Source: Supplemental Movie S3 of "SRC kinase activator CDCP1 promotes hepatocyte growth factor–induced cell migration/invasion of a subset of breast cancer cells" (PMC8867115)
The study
The authors change the levels of CDCP1, a transmembrane scaffold of SRC kinase, in human breast cancer cell lines and test how the cells respond to HGF. T47D is a low invasive line with no detectable MET (the HGF receptor) or CDCP1, so both were introduced.

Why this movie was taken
It is one of two movies of T47D cells expressing MET plus CDCP1; two companion movies show cells with MET but without added CDCP1. Green is Lifeact-GFP, which labels filamentous actin. Single fluorescence panel, time-lapse microscopy. HGF was used at 100 ng/ml; time zero is presumably HGF addition. The printed clock runs from -00:15:00 to 05:43:00, apparently h:min:s, about 1 min per frame, but the legend says 1 h of observation after HGF, so the true time scale is unsure. No scale bar is visible.

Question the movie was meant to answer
In cells with MET and CDCP1, do the actin signal and the cell outline change after HGF, and if so how and when?

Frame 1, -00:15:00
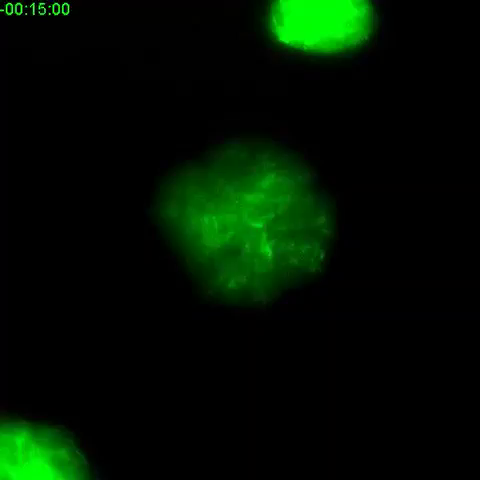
These T47D breast cancer cells carry two introduced parts: MET, the receptor for HGF, and CDCP1, a transmembrane scaffold that binds SRC at the membrane. In other epithelial cells, HGF makes MET dimerise and phosphorylate itself, and the signal passes through PI3K, RAS and Rac to Arp2/3-driven actin assembly, which pushes out lamellipodia and ruffles and loosens cell contacts. SRC held by CDCP1 could strengthen that output, and the experiment probes whether actin and cell outline respond when both proteins are present.

Before HGF, the actin looks unpolarised and the edge quiet. The central cell, or perhaps a tight group of cells since T47D grows in compact islands, is rounded and gently lobed, with no broad lamella or leading edge. Lifeact reports short bundles and patches of F-actin in the interior, plus small puncta near one margin that may be adhesion-linked actin or small protrusions. The brightest short segments could be cell-cell borders or folds of the upper surface; one frame cannot separate these. The diffuse haze is probably unbound Lifeact and out-of-focus light from a thick body, so a thin, dim lamella could be missed. The two much brighter neighbours probably express more Lifeact-GFP, so brightness does not compare F-actin between cells.

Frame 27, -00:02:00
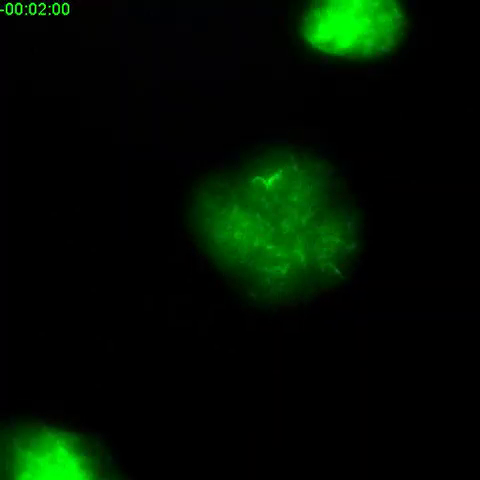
The cells keep remodelling their F-actin before HGF, without turning it into spreading. In the central cell or island, Lifeact-labelled patches appear, rearrange and fade within a few clock minutes. A hooked actin structure forms near one margin and then disperses, and an interior patch grows into a branched cluster by -00:04:00, with a single sharp, curved ridge near the same place by -00:02:00. This turnover argues against most bright segments being stable cell-cell borders and fits ruffles or folds on the cell surface, probably built by basal Arp2/3 activity and then disassembled. Some of the last change could be refocusing.

The lobed outline barely changes and no lamella extends, so these bursts probably stay too local and brief to move the edge. All cells shift together after -00:04:00, so this is field displacement, not migration. Any HGF effect must therefore exceed this restless baseline, for instance as sustained edge ruffling or spreading.

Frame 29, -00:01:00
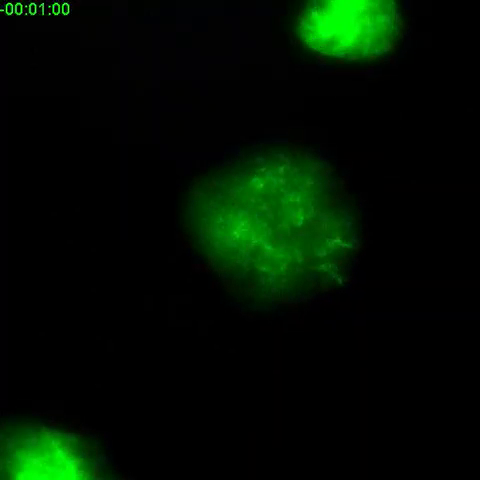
The actin keeps turning over just before HGF, and the cell still does not spread. Within one clock minute, the sharp curved ridge near one side of the central cell or island is replaced by scattered Lifeact puncta and a small rounded patch. This fits a surface fold or ruffle that collapses as its branched filaments are cut and depolymerised, probably by cofilin.

Meanwhile, two short streaks at the opposite margin become clearer and more branched. The lower one was already there a minute earlier, so these may be longer-lived bundles, such as small protrusions, retraction fibres or adhesion-linked actin. A small focus change could also hide the ridge while sharpening these streaks.

The lobed outline holds and no lamella forms, so this looks like local redistribution of F-actin rather than a polarised response. If zero marks HGF addition, these marginal streaks belong to the baseline and should not later be credited to HGF.

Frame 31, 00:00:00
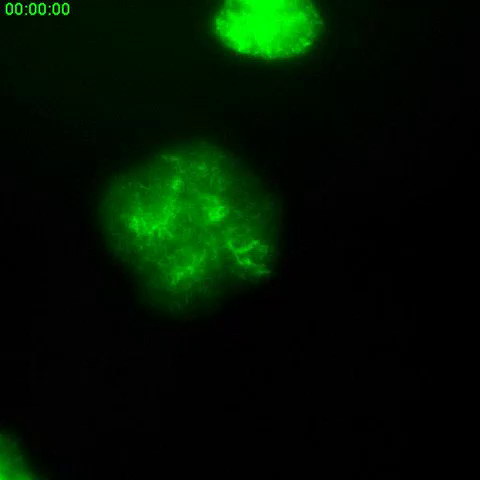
At the presumed moment of HGF addition, the central cell or island shows coarser, more connected F-actin but has not spread. The two Lifeact streaks near one margin have become a forked, ridge-like structure reaching inward. Their persistence through this interval favours longer-lived bundles or surface folds over passing ruffles. Elsewhere, scattered puncta give way to broader patches fringed with fine filaments, as branched assembly in ruffles or cortical folds might produce.

Much of this may be focus, because fine texture sharpens across the whole cell and puncta also become clearer along the rim of the bright neighbour. All the cells shift together, as if the dish had been disturbed, perhaps while HGF was added.

The lobed outline keeps nearly the same size, with no lamella. In other cells, MET is phosphorylated within minutes of HGF, and ruffling follows, so a response this early is possible but cannot be credited yet. Actin that stays reorganised, or an edge that advances, would be stronger evidence.

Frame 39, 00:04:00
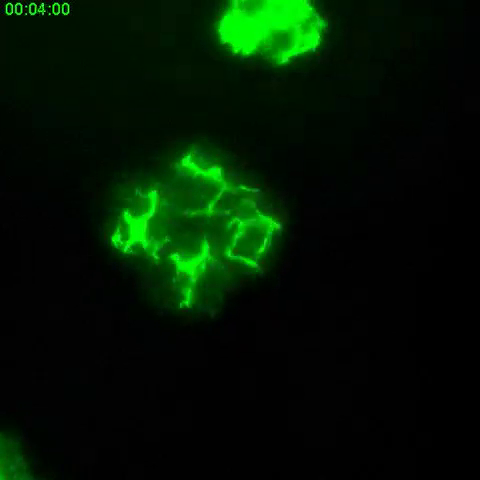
The cells now mount a strong actin response that clearly exceeds the restless baseline, starting within one clock minute of presumed HGF addition. Short streaks appear across the central cell or island by one minute, link into ridges and loops by two, then thicken into bright branched ridges in about four territories by four. Fine F-actin contrast reaches about 2.5 times its earlier level, and the diffuse haze dims between the ridges, probably as Lifeact moves onto newly built F-actin.

The ridges are rebuilt every minute, which suits dorsal ruffles better than fixed cell borders. A closed loop near one margin is smaller at four minutes than at three. In other cells, HGF drives circular dorsal ruffles through Rac, N-WASP and Arp2/3 [PMC11507850], so this may be one. The earlier forked streaks were absorbed into this remodelling, so they were not stable bundles.

Refocusing may add sharpness, but the brighter neighbour also develops ridges and gaps, suggesting a shared stimulus. The outline has not spread, so actin responds before the edge. Islands with MET alone also ruffle in the companion movies, but from about three to five clock minutes, against one to two in the pair with CDCP1. CDCP1 is therefore not required, though it may hasten the response; two islands per condition cannot settle this.

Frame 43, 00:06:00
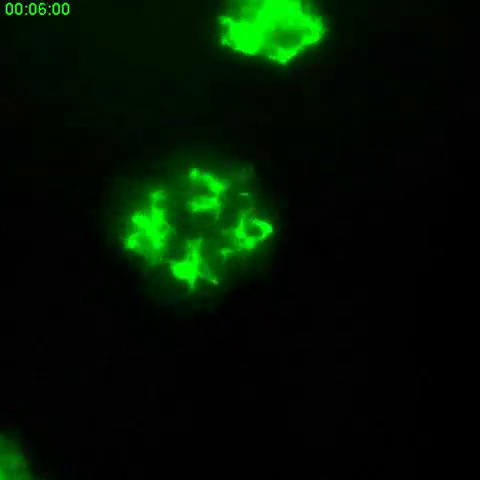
The F-actin ridges now gather inward into compact clusters, as dorsal ruffles would when they close. The clearest case is the loop near one margin, a wide four-sided ring at four minutes, which is partitioned into smaller compartments by five and leaves one small, thick-walled ring by six. This supports the earlier idea of a circular dorsal ruffle; in other cells such closure can end in macropinocytosis and receptor uptake, but no vesicle is seen here.

Elsewhere, thin branches shorten or merge into thick patches, and the outer tips of the ridges retreat on all sides. Disassembly at the tips, continued Arp2/3 assembly or myosin II contraction could all contribute. The blurrier texture also allows a focus shift to a higher plane, where ridges would look thicker and closer together.

The four territories persist while their ridges are rebuilt, so each may be the upper surface of one cell in a small island. No lamella has appeared, so the response is still mainly dorsal rather than spreading.

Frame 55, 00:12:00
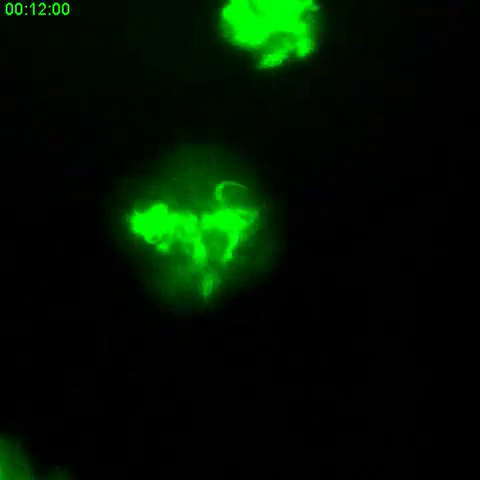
The cells are still in the actin response, but F-actin now collects into a few large masses rather than many separate ridges. Two of the four actin territories join by eight minutes. The lower one then thins to faint strands, while actin builds across the middle, and by twelve minutes two thick masses nearly meet. This merging weakens my earlier idea that each territory is the top of a separate cell; ruffles fusing on a shared surface, or a cortex pulled together by myosin II, fit better.

New ruffles still form. The upper territory shrinks to a short column by nine to ten minutes, then opens into a thin, curved ridge by twelve, like the rim of a new circular dorsal ruffle or cup. Sustained Rac and Arp2/3 activity downstream of MET would probably explain this.

As actin gathers inward, the periphery loses Lifeact: the outer haze falls to roughly half its level at two minutes, and the sharp edge draws in by about a tenth of the radius before partly recovering at twelve. Probe moving onto central filaments, or a cortex contracted by myosin II, would fit; a faint halo still marks nearly the old extent, so refocusing could contribute. No lamella is visible, so the response has not become spreading.

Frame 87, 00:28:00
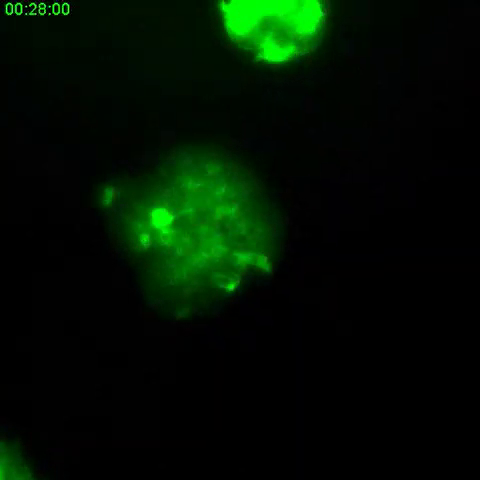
The cells now move their actin response from the dorsal surface toward the edge. The merged F-actin masses split into about four compact clusters by 17 to 20 minutes. Most of these disperse by 23, and the last, on one flank, shrinks to a small knot by 28. Diffuse, mottled Lifeact refills the body, whose dimmed periphery brightens again by about 20, as expected if cofilin-driven disassembly releases the probe, although a lower focal plane could add to this. The thin curved ridge is a short streak by 15 minutes and then gone, so it did not mature into a lasting cup.

At the opposite margin, a faint strand at 20 to 23 minutes thickens into ruffle-like ridges by 25 to 28, and a small protrusion emerges on the far side from about 25 and carries an actin-rich tip by 28. MET-driven Rac and Arp2/3 activity has probably shifted outward, perhaps as early dorsal signalling fades. The body regains roughly its size before HGF but has not spread beyond it, so these remain local ruffles, not a broad lamella.

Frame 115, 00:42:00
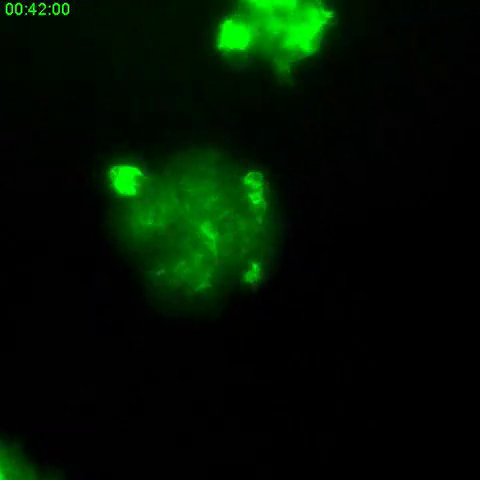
The cells now concentrate actin assembly at their margins, in ruffles that push out but do not hold. The small protrusion seen at 28 minutes grows, reaches outward by 35, and at 37 opens into a thin sheet with a curved, actin-rich rim, the first lamella-like structure in this movie. By 39 it has become a compact mass, which is brighter and larger at 42. Probably Arp2/3 drove the sheet out, but it anchored poorly to the substrate and folded back; a bleb rebuilding its cortex is less likely, because F-actin was there from the start.

Along the other margins, ruffles come and go within minutes, and some form small rings by 39 to 42, perhaps cup-like ruffles. The flank knot swells again and frays into filaments at 31, then fades by 42, as assembly continues its shift outward. The brighter neighbour also grows a lobe and a process, but the central body has not spread.

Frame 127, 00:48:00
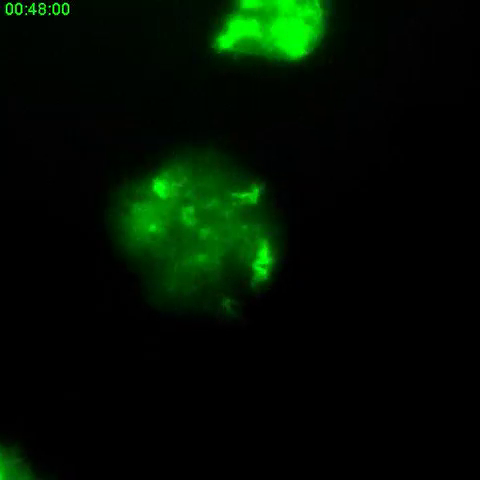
The cells are still building actin at the margins, but the largest protrusion has failed and been drawn back. Its compact F-actin mass sends a tail inward at 44 minutes, loosens into a coiled, dimmer ruffle by 45, and ends as a small knot over the body by 48. This supports the poor-anchorage idea: without stable adhesions, retrograde flow and probably myosin II would pull the ruffle back while cofilin dismantles its filaments. Lifeact brightens diffusely on the adjacent flank, perhaps as filaments disassemble there, though a thicker or out-of-focus region is also possible.

The two ruffles on the opposite side keep roughly their places while changing form each minute. The upper one forks, opens and compacts again; the lower one loosens at 45, then grows into a thick marginal ridge by 48. Local Rac and Arp2/3 activity probably outlasts any single ruffle.

The brighter neighbour also withdraws its process by 45 and remodels its lobe into a straighter, angular edge. The central body still has not spread.

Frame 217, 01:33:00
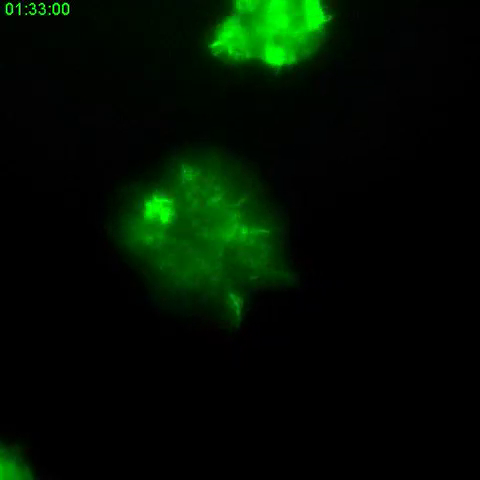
The cells keep firing actin bursts at favoured sites, and the outline is now changing. The flank knot I read at 48 minutes as the remnant of a failed protrusion was more than debris: F-actin regrows there by 55, hollows into a cup-like ring at 1:11, compacts by 1:18, disperses by 1:25 and is rebuilt by 1:33. A small ring also appears on the far margin at 1:03 and is gone by 1:11. Such recurrence suggests lasting local Rac and Arp2/3 activity, perhaps sustained by MET and CDCP1-bound SRC.

On the opposite side, the thick marginal ridge breaks up, and a process reaches past the old edge by 1:25. By 1:33 two pointed processes flank an inward-curved edge, with thin straight bundles nearby. This shape fits tips held by adhesions with myosin II tension between them, though adhesions are not labelled. The neighbour's edge also turns spiky. The central body gains corners but little area, so this is local protrusion, not full spreading.

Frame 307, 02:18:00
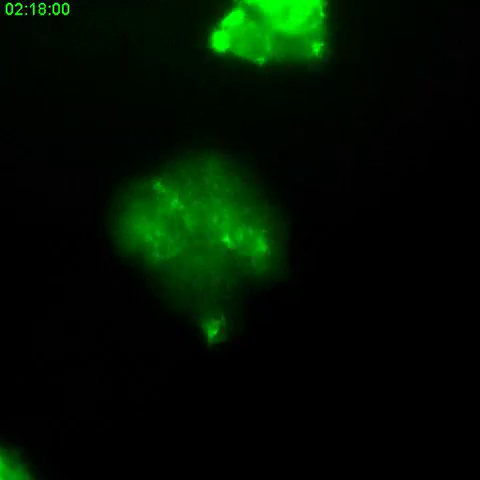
The cells now keep one protrusion alive while their dorsal ruffles go on cycling, a first hint of polarity. Of the two pointed processes at 1:33, one has withdrawn by 1:48, so any adhesion at its tip was short-lived. The other compacts to a knot at 1:41, then reaches outward with an actin-rich tip by 1:48. The tip dims at 2:03 and partly draws back at 2:11, but is rebuilt by 2:18, with the body tapering toward it. Repeated Rac and Arp2/3 bursts with somewhat better anchorage would probably explain this survival, though adhesions are unlabelled.

On the flank, F-actin forms an elongated ridge ending in a ring at 2:03; a separate ring appears near the margin at 2:11 and is reduced to puncta by 2:18. This fits circular ruffles or cups, but uptake is not visible.

The neighbour's spiky edge becomes straighter between actin-rich corners, suggesting tension. Neither cell or island has spread broadly or clearly migrated.

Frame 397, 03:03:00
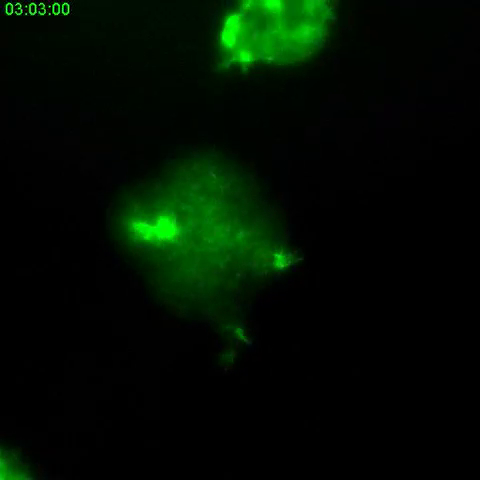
The cells keep protruding from the same few sites, but they now extend two processes, which weakens my earlier hint of a single polarity axis. The surviving process never fully withdraws: its actin tip opens into an elongated loop at 2:25, compacts by 2:41, fans into a wider ruffle at 2:48, and by 3:03 is a thin streak with a dim patch beyond. It reaches farther but is slimmer, so anchorage there is probably still weak.

On the adjacent margin, ruffles come and go until 2:48. Thin, straight bundles then project by 2:55, and a spiked corner with dense F-actin stands there by 3:03. Bundled filaments may have stabilised this edge better than ruffling did.

The flank builds a compact mass at 2:41, disperses it, then assembles a larger one by 3:03; a small cup forms elsewhere at 2:55 and vanishes. Dorsal actin bursts thus remain strong, not fading. The neighbour's straight edge rounds up, so its tension was transient. Neither has spread broadly.

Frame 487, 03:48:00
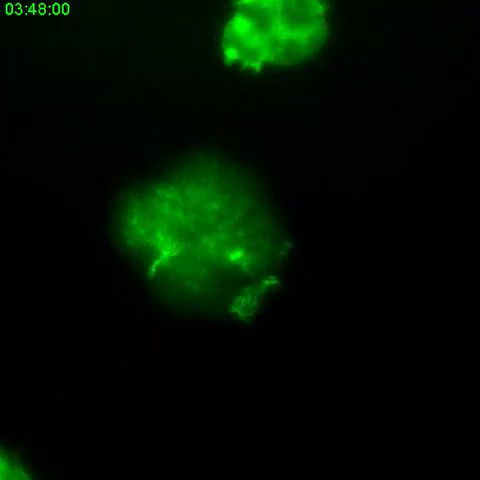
The cells lose both processes and round up again, yet F-actin bursts continue, so actin assembly does not seem to be what limits spreading. By 3:11 the spiked corner is gone and the long process has shortened to a taper, with a ruffle near its base and a thin straight strand running inward. That strand is gone by 3:13; it may be a bundle briefly under tension as myosin II pulls the process in, though it could be a surface fold. By 3:25 the outline is smooth and rounded. I was wrong that bundling had stabilised the spiked corner; weak adhesion and cortical tension probably undid both processes.

The flank mass disperses by 3:11, is rebuilt by 3:25, then fades and partly recovers before dispersing by 3:48. Marginal ruffles also keep re-forming, including a small cup at 3:41 and, from 3:45, a broader meshed ruffle that reaches slightly past the rounded body by 3:48, probably through continuing Rac and Arp2/3 activity. The neighbour likewise pushes out a knob by 3:18 and withdraws it by 3:25. Neither shows lasting polarity or spreading.

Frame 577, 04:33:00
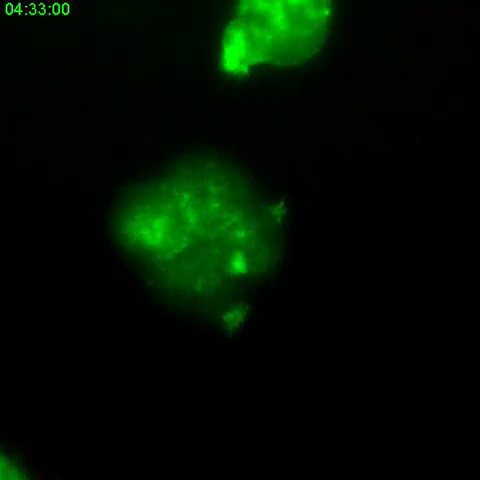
The cells keep assembling F-actin in pulses at a few favoured sites, and one stretch of margin now stays active for the whole interval. The broad meshed ruffle divides by 3:55. Its upper part flares by 4:03, fades by 4:11, flares again from about 4:13 to 4:27 and then gives way to a patch farther inward, while its lower part changes shape but persists to 4:33, slightly beyond the rounded body; at 4:00 it briefly forms a small ring. Such persistence with constant remodelling suggests lasting local Rac and Arp2/3 activity, probably fed by MET. The dim gap behind this ruffle may be a thin sheet holding little Lifeact, so the edge may be less fully retracted than I thought.

The flank builds a dense mass at 4:03, splits it by 4:11 and regains a diffuse one by 4:33. A small new marginal ruffle appears by about 4:22 and persists.

The neighbour gathers F-actin into one corner, which becomes a blunt lobe by 4:33, a local polarity that may not last. The central body has not spread or migrated.

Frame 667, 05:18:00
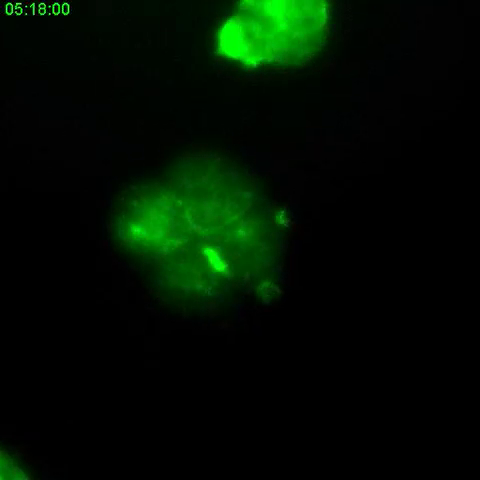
The cells keep moving their F-actin assembly between sites instead of building one lasting front. The marginal ruffle I thought persistent hollows into a ring at 4:41, joins a branched interior ruffle by 4:48, shrinks to a knot and is gone by 5:03, so its Rac and Arp2/3 activity was not permanent. A chain of ruffles reaches that margin again by 5:11, leaving a small ring beyond the body by 5:18. The flank mass breaks into ridges by 4:48, while a new site nearby compacts by 5:03 and disperses by 5:18. A dense bar of F-actin now lies centrally, probably a collapsed ruffle or surface fold.

A fine arc and dim clefts now divide the body into lobes, reviving my earlier idea of several joined cells; if so, HGF has not scattered them. A curved surface fold remains possible.

The neighbour's lobe narrows, then swells into a smooth, rounded knob by 5:11, perhaps a bleb recruiting cortex. Neither body has spread.

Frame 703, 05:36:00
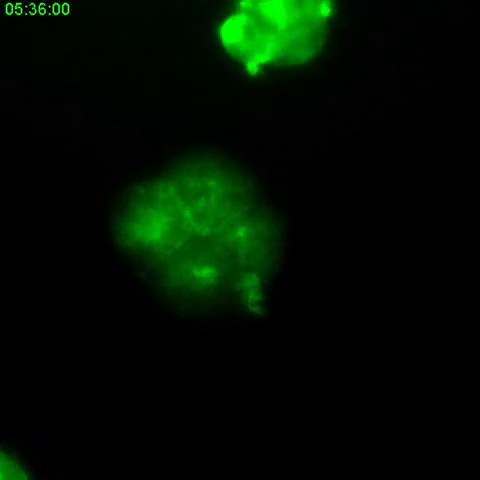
The cells keep pulsing F-actin at scattered sites, and assembly again shifts along the margin without the body spreading. The central bar broadens by 5:21, changes shape every few minutes, then drifts outward and dims to a diffuse patch by 5:36. This fits a dorsal ruffle being remodelled and dismantled, probably by cofilin, rather than a fixed cell border.

At the margin, the small ring compacts at 5:21, fades and splits by 5:27, then is replaced by 5:33 by a long, folded ruffle reaching past the body. Local Rac and Arp2/3 activity probably outlasted the ring. The ruffle farther along shrinks from 5:30 and is gone by 5:36.

The fine arc and clefts largely keep their places while ruffles turn over, strengthening the case for joined cells that HGF has not scattered, although no junction marker confirms it. The neighbour's knob briefly sharpens to a point at 5:30, which fits a simple bleb less well, and a small actin-rich bud grows beside it.

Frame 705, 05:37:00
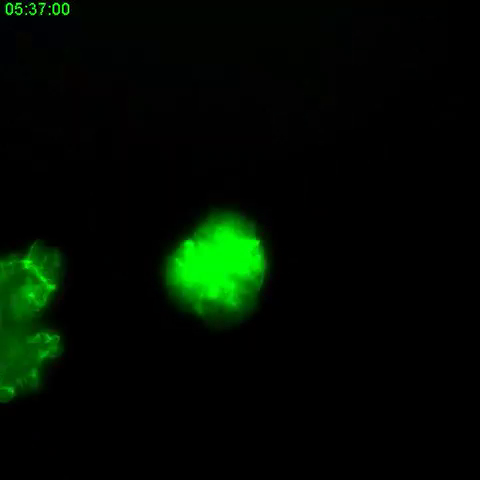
These are different cells, not the central island changing. The bodies' spacing, shape and brightness all change within one clock minute, far faster than T47D cells could migrate or contract, and the original island, still dim and lobed, appears at this same clock minute in the companion replicate with MET and CDCP1. The bright, compact body is therefore not the island rounding up, and no change can be attributed to HGF across this break.

If these cells had the same treatment, they show that the actin pattern is not peculiar to one island. The partly visible group carries sharp Lifeact ridges, short spikes and a small ring near its scalloped margin, fitting Rac- and Arp2/3-driven ruffles and perhaps a cup. A straight actin seam could be a cell border or a fold, and the dim sheet beyond it may be a small lamella.

The bright cell is rounded with a jagged actin-rich surface, but its saturated interior hides individual structures. Neither shows broad spreading, though their earlier shape is unknown.

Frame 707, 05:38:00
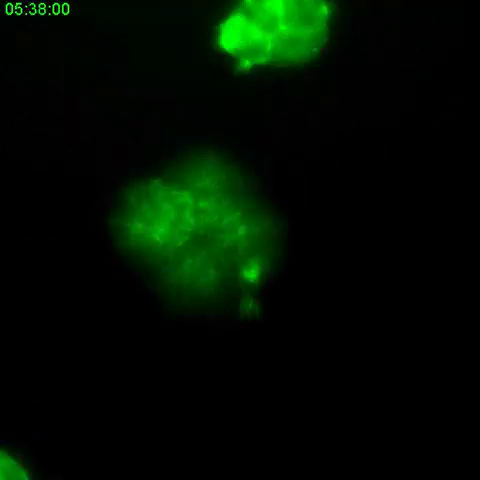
The original island is back in view, so its story continues across the one-minute break, and its actin is still turning over without spreading. The lobed dim body, the brighter neighbour and its small bud match their forms at 5:36. The single view of other cells at 5:37 was therefore a switch of field, not an event in this island.

Since 5:36, the F-actin bar in the lower part of the body has dispersed. The long, folded marginal ruffle has separated into a dense patch near the edge and a small striated patch just beyond it. The dense patch could be a ruffle compacting as it closes, and the striated one the fine bundles of a small protrusion or retraction fibres; local Arp2/3 assembly and cofilin disassembly would probably explain both within two clock minutes. Fine mottling and short ridges persist over one lobe, fitting small dorsal ruffles or cortical folds, although much of the body is out of focus.

The brighter neighbour keeps actin-rich seams that divide it into compartments, probably cells still joined. Neither body has spread or scattered.

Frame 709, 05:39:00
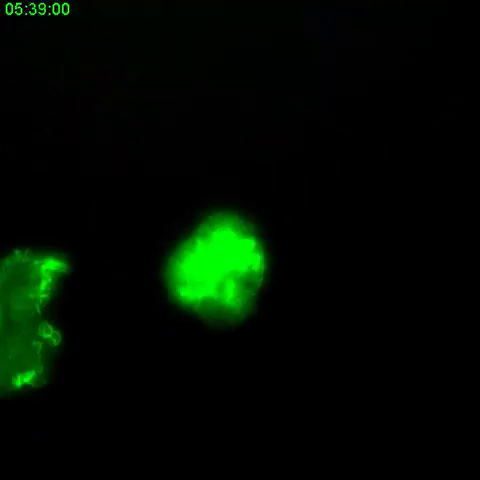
The abrupt change is again a switch of cells, not a response: the saturated round body and the partly visible scalloped group seen at 5:37 replace the dim island. The companion replicate shows the original island at both 5:37 and 5:39, so fields have probably been exchanged between recordings, and these two views belong to a separate field whose treatment is not stated.

In the scalloped group, Lifeact marks dense F-actin at two marginal corners and, between them, adjoining small rings with thin actin walls and dim centres. These could be cup-like ruffles built through Rac and Arp2/3, or blebs recovering their actin cortex; one view cannot separate these. The single ring noted at 5:37 may have been rebuilt or joined by another. The bright cell stays rounded, with a dim pocket beside a dense actin column, perhaps a surface fold. Neither shows broad spreading, and their treatment remains unknown.

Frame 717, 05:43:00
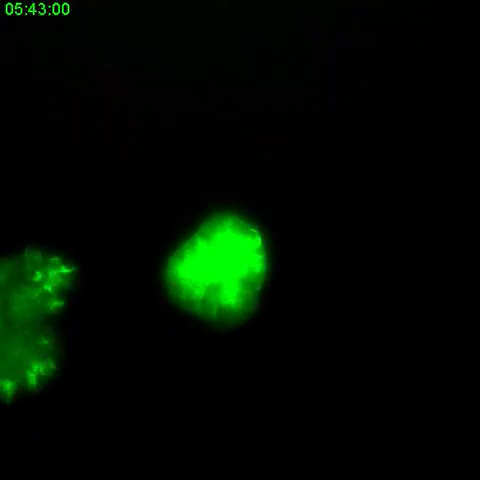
The group with the scalloped margin is rebuilding its F-actin within minutes, so its actin-rich corners are dynamic ruffling sites. The adjoining rings shrink to one compact ring or knot by 5:41, and only faint puncta remain near that site by 5:43. Cup closure or bleb retraction would both fit. Actin thickens in the lower corner, then splits into separate marginal patches. The upper ridge compacts and forks, then breaks into short ridges and a small spike at the edge. Local Arp2/3 assembly and cofilin disassembly probably drive this turnover, although the softer last view may exaggerate the breakup.

The bright cell's dim pocket shifts and partly fills, but it stays rounded.

As the movie ends, neither body has spread. The original island, visible over these minutes in the companion replicate, also keeps a marginal ruffle and has not spread. There, actin began to reorganise within one clock minute of presumed HGF addition, whereas protrusions came later and stayed local and reversible. MET-only islands in the companion movies ruffle too, but start a few clock minutes later and settle into steadier actin, so CDCP1 may speed and prolong the response rather than switch it on.

